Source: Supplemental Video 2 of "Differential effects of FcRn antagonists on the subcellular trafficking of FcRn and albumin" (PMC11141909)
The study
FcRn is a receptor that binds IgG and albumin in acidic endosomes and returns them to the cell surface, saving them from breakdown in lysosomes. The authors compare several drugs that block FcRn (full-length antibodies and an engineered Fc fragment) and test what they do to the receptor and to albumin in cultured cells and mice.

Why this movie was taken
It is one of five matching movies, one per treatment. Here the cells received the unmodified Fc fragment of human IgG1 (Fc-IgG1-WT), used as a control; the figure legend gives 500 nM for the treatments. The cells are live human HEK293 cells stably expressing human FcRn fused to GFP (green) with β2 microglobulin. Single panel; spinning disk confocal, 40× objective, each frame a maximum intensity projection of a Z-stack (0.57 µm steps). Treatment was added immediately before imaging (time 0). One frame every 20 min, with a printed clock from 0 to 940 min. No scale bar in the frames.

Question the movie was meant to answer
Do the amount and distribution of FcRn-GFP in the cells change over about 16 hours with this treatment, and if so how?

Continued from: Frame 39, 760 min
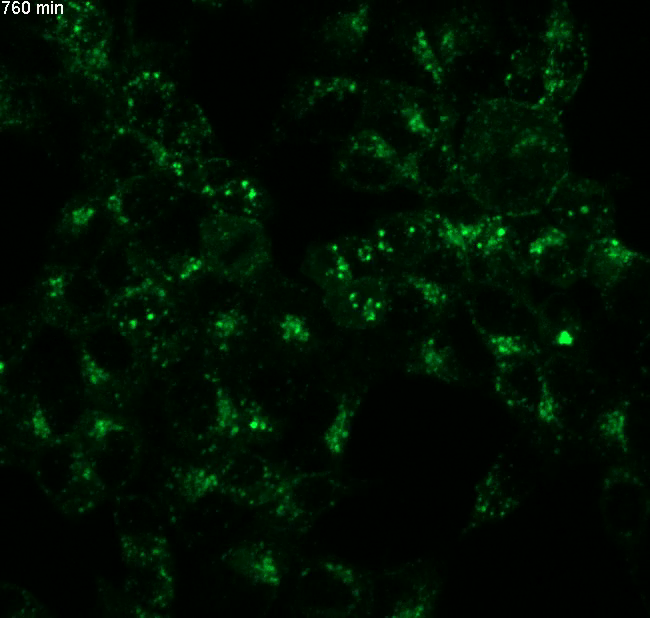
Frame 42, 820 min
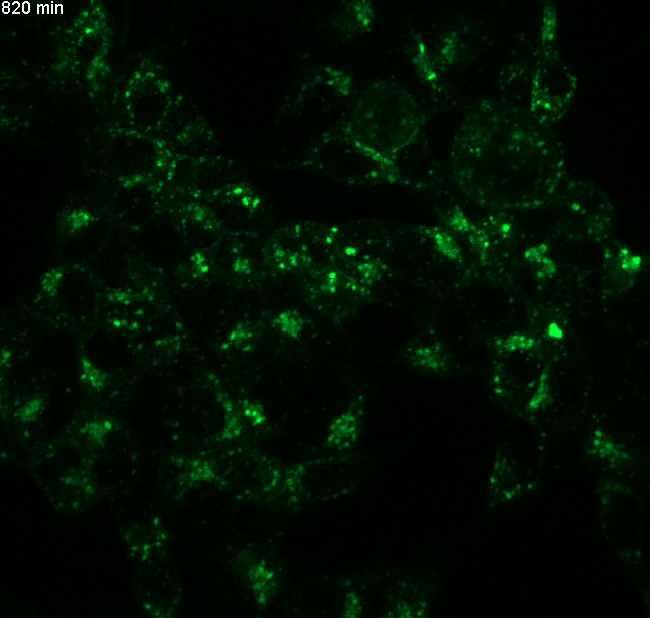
Mitosis again takes FcRn endosomes apart in one cell while reassembling them in others. Left of the upper gap, the dark bar persists at 780 min but is gone by 800, when loose puncta fill the cell's place; by 820 two adjoining outlines each hold a cluster. This fits division into two daughters and supports the metaphase reading.

Above the gap, another cell's compact cluster breaks into scattered puncta by 780 min, and the cell is round and diffuse by 800 to 820, probably in mitosis. The cluster in the cell below stretches along their shared border, probably squeezed there by the rounding neighbour, so this bright line is not good evidence of surface receptor gain.

The unusually large round cell loses its remaining central patch, keeping scattered puncta, but stays undivided after an hour. A slow, possibly polyploid mitosis is plausible. The cell at the outer right margin has now lacked a compact cluster for over three hours, longer than any mitosis followed here, so it may be arrested or unwell. The central daughters flatten and keep bright, coarse endosomes. Interphase clusters and the intense body persist, without evident receptor loss.

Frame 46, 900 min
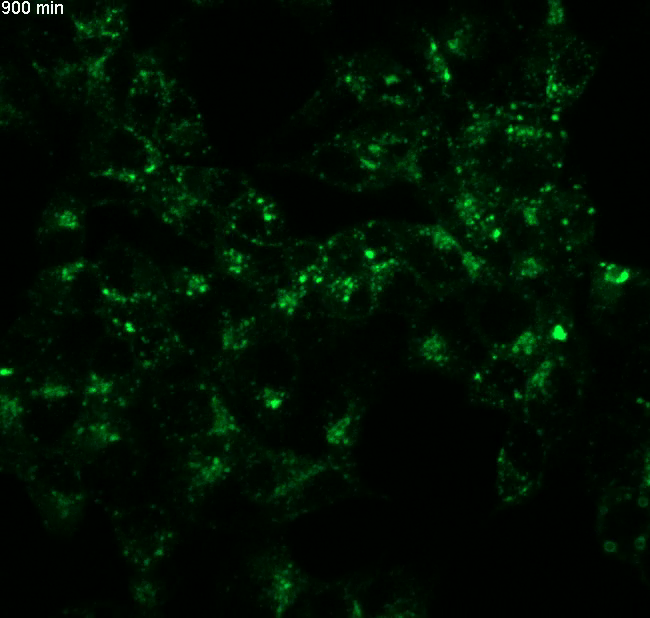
Mitosis ends in both cells I was following, and FcRn returns to discrete endosomes in each. The large round cell at upper right brightens into many puncta around dark, probably nuclear areas by 840 to 860 min, then gathers them into coarser groups and a short row by 900. This fits mitotic exit, though crowding hides how many daughters it made. The cell above the gap stays round and diffuse through 880 min; by 900 compact clusters lie above and below its place, probably in two daughters. The bright line on its border had already condensed into a patch by 840, which supports endosomes rather than surface receptor.

At lower right, a dim cell shows several ring-like vesicles by 900 min, with FcRn brighter at the rim than in the middle, as expected of receptor on a limiting membrane. The middle is only slightly dimmer, because the projection also includes membrane above and below it. They could be swollen endosomes or macropinosomes, and neighbours lack them.

The central daughters' coarse endosomes collect beside dark nuclei, and the intense body persists. Fifteen hours of wild-type Fc brings no evident receptor loss or general surface gain.

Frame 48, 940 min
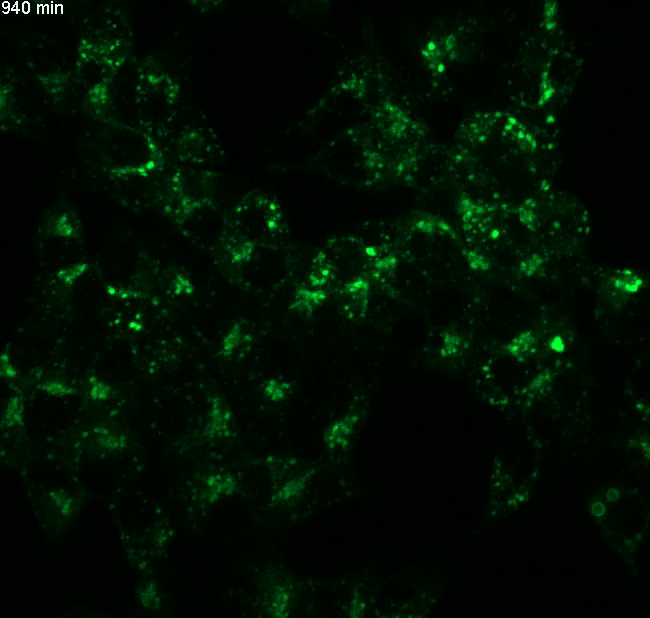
With no clear new mitosis, these cells end the movie with FcRn mainly on juxtanuclear endosomes. In the large cell at upper right, puncta gather along one side of a broad dark area by 940 min, probably around a large nucleus or several nuclei. No separate daughters are evident, so mitosis without complete division is plausible. Beside it, the cell at the outer right margin has gained a few bright puncta but still has no compact cluster, over five hours after losing it. The daughters above the gap loosen their compact clusters into broader groups of finer puncta.

At lower right, two clear ring-like vesicles remain by 940 min, fewer than at 900; fusion, shrinkage or loss of receptor could explain this. At the right edge, a bright compartment resolves into several puncta by 920 min, while the intense compact body below persists.

Over nearly 16 hours, total FcRn in the field ends where it began, with no general surface gain. The brightest, coarsest puncta are now about three times as common as at two to three hours, but they rise as much in medium alone, so this drift does not need Fc. Balanced synthesis and degradation could still hide turnover.

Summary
In these HEK293 cells, FcRn resides mainly on endosomes. From other work, it binds IgG Fc and albumin at acidic pH there, carries them to the surface and releases them at neutral pH. Wild-type Fc should ride this cycle as an ordinary ligand.

At 0 min most cells hold FcRn-GFP in compact juxtanuclear clusters. Clusters loosen over the first 20 min, losing about a fifth of their peak brightness, and reach about a third by 180 min while total signal stays level. Cells in medium alone do the same. Mitosis then drives the clearest changes: cells round up, their clusters disperse into dim puncta and haze, and compact endosomes return after division. One central cell loses its cluster by 140 min, and bright clusters reappear in its place by 180 min. Two slower neighbouring mitoses, in progress by 660 min, yield small daughters by 740 and coarse puncta by 760.

Between mitoses, clusters change shape cell by cell. Endosomes coarsen in some cells around 480 min and become finer by 540 in the central cell, while an intense body on the right persists from 660 min. From about 700 min bright, coarse puncta become more common, and at 940 min FcRn is still mainly in endosomes.

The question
With wild-type Fc, the amount of FcRn-GFP in the field does not fall or rise: it stays within about 5% of its starting value for 940 min, and there is no general surface gain. Its distribution does change, through early loosening of clusters, reversible mitotic dispersal and a late rise in coarse, bright puncta. The matching medium-only movie shows the same early loosening and a similar late rise, roughly threefold between two to three hours and the end in both, so neither needs Fc. This agrees with other work in liver-derived cells, where four hours of IgG left surface FcRn unchanged (PMC5560688). By contrast, in the matching movie with the engineered Fc blocker ARGX-113, clusters and puncta become clearly brighter from the first hour, so a receptor response of that kind would have been seen here.

Limits remain. There is one field per treatment, and cells divide and move in and out. The number of clusters rises by about half in both movies while the total stays level, so FcRn per cell may have fallen in both; bleaching cannot be separated from this. Balanced synthesis and degradation would also be invisible.

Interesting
1. FcRn endosomes scatter in mitosis and regather, often within 20 to 40 minutes. In other human cells, early endosomes gather at the spindle poles as mitosis begins and then disperse, some moving along the spindle (PMC6163544). Recycling may therefore pause or change during division. I am fairly confident of the redistribution, but the effect on recycling is a guess. Labelled albumin or IgG release could be measured in mitotic and interphase cells, with DNA and centrosome markers.

2. Two cells at upper right do not recover in the usual way. A large one rounds by 760 min and regains puncta by 840 to 860, but shows no clear daughters at 940. Another, at the outer margin, loses its cluster by 620 min and still has no compact one at 940, far longer than the other mitoses. Failed cytokinesis, polyploidy or mitotic arrest is plausible, with low confidence because crowding hides their borders. A histone and membrane reporter would test this, with less-illuminated cells as a control for light damage.

3. Some compartments become unusual: coarse late puncta, the persistent intense body, and ring-like vesicles at lower right by 900 min, two of which remain at 940. They could be fused endosomes, FcRn-bearing lysosomes or macropinosomes. I am fairly confident the rings carry FcRn on their limiting membrane, since the rim is brighter than the middle, but unsure of their identity. EEA1, Rab11 and LAMP1 markers, pH probes and fluid-phase dextran would distinguish these. Because coarse puncta also build up in medium alone, time in culture, crowding or light exposure should be tested as causes.

